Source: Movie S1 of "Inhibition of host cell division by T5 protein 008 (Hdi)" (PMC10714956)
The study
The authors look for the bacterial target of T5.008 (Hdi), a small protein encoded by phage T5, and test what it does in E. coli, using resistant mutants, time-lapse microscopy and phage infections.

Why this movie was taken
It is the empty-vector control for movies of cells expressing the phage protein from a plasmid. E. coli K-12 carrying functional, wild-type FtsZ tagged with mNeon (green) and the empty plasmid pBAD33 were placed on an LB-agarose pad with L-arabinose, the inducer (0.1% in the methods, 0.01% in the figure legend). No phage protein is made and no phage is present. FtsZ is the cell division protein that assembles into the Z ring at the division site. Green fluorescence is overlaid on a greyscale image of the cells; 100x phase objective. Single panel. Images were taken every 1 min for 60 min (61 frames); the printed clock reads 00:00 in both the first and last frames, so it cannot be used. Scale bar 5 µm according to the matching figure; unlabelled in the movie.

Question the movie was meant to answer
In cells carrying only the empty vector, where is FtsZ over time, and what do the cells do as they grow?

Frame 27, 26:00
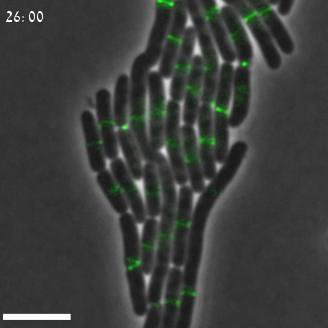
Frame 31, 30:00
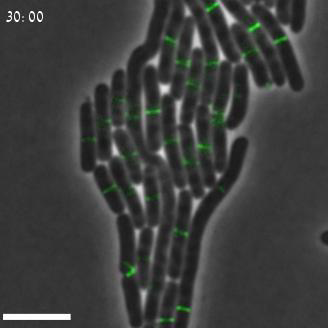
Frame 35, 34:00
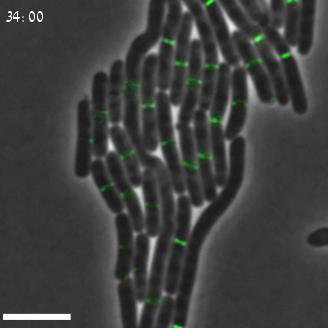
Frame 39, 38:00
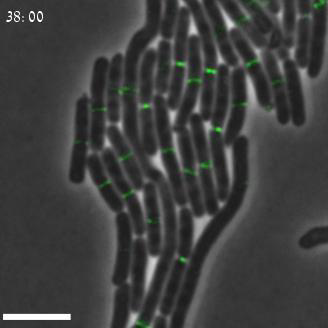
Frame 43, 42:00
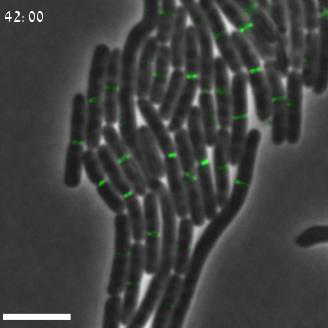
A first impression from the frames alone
Abrupt separation leaves FtsZ at one daughter's new pole while her sister starts nearly empty. Seen: within about one frame of the septal focus vanishing, the upper daughter swings out of line. Faint FtsZ stays at her new pole until at least about 44:00, and she has a midcell band by 30:00. Her sister is nearly empty and gains a thin band only around 34:00. Known: E. coli FtsZ normally leaves the septum before the envelope closes. Inference: crowding stress may have pulled this pair apart before the septal FtsZ was disassembled, giving one daughter the remnant and perhaps a head start on her ring. This event joins three separate notes (fast swing, polar remnant, sister asynchrony) and suggests that mechanics can affect how FtsZ is shared. It is one pair, and the two timings may be unrelated.

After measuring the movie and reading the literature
A green speck remains after one odd division
After one E. coli pair divided through a misshapen FtsZ ring, a small green speck stayed at one daughter's new tip for about 20 minutes; it may be a tiny pinched-off body, but whether it has its own membrane was not tested.

The decisive test, a membrane label, is absent, and the count is against a simple rule: of five misshapen rings I examined in two movies, two were followed by a long-lived green body and three were not. The examples were not chosen blind.

The event itself is real. A right-edge pair holds a bright septal focus at frame 27; a minute later the upper daughter has swung out of line with a faint spot at her new pole. About three quarters of the focus signal is gone at once; the remainder can be followed to about frame 50, some 22 min. My registration check missed this visible swing, so it says nothing about the rest of the colony.

Two parts of the description change. First, the spot is compact and often paler than cytoplasm, on the shoulder of the pole; in frames 45-50 it lies in or beside a bright gap between cells. Second, the sister did not start empty. Before separation both daughters had similar midcell clouds (3816 and 4328 in frame 26); the lower one then dimmed and formed its band 3-4 min later. That delay is seen, but it is one pair.

The parent ring had two offset strands in frames 12-23. Five other septa in the same colony left no lasting remnant. In Movie S3, which carries mutant FtsZ, a lumpy ring collapses into a round focus at frames 22-24, tracked to 32; a similar body is present from 33 to 61. The link across the jump at 33 is inferred, and the focus before it may be a septum not yet closed. Its brightness also varies. S3 therefore shows a possible repeat and does not settle whether the body forms before separation. S4 has a body of unseen origin.

The leading reading is that a misassembled ring left a compact FtsZ body, probably pinched off; a stable clump inside the pole is a close rival. Early mechanical separation is not excluded, but there is no evidence that force set how FtsZ was shared or gave one daughter a head start.

The source paper reports distinct rings and normal division, and its Fig. 3 marks no such remnant. The nearest paper opened reports lasting polar FtsZ in B. subtilis. What is left as new is a single wild-type-FtsZ E. coli case. Membrane dye, photobleaching recovery and a blind count of septa by ring shape would decide it.

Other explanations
1) Stable FtsZ-mNeon clump inside the new pole, about 0.3. For: slow fading; some frames overlap the cell; small size. Against: pale contrast and gap position in 45-50.
2) Mechanical pull-apart before the septal FtsZ was disassembled (the reader's view), about 0.12. For: swing and signal drop fall in the same 1-min interval; S3 also has a focus before its reorientation. Against the sharing part: similar midcell FtsZ in both daughters before separation, and a lasting compact spot instead of release into the cell. Not excluded: force causing early separation. No swing speed or force was measured.
3) Neighbour light, optical or codec artefact, about 0.1. For: blocky chroma, spot abuts a neighbour in 30-35. Against: it stays with this pole when the neighbour slides away in 36-42.
4) Sister ring asynchrony is unrelated (ordinary variation): plausible, untestable with one pair; no other sister pairs were timed.

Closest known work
Nearest paper opened (passages): PMC7078482. In B. subtilis, mNeonGreen-FtsZ stays transiently at new poles after septation and indefinitely in minD mutants; it also cites minicells from FtsZ overproduction in E. coli. Same: FtsZ kept at a new pole. Differs: species, and polar rings as the normal course. Left as new: one wild-type-FtsZ E. coli pair with a compact pole-side remnant after a two-stranded ring.
Abstracts only, not opened: PMC6147132 (E. coli minicells as damage disposal), PMC2818839 (E. coli daughters slide side by side on agar), PMC4999543 (fast mechanical separation in Actinobacteria), PMC5256927 (ClpXP and FtsZ at the E. coli septum; opening it failed when calls ran out).

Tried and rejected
Ring shape as a sufficient cause: rejected, 3 of 5 misshapen rings left no lasting body. Whole-field jump check by registration: uninformative, it missed the known swing. Automatic tracking for a rate: failed on this spot. S3 as proof that the body precedes the swing: withdrawn, because septal closure there is not seen and the link across frame 33 is inferred. Steady brightness as proof of isolation from the cytoplasm: withdrawn, no bleaching control. A luma-only enlargement was not run (no calls left).

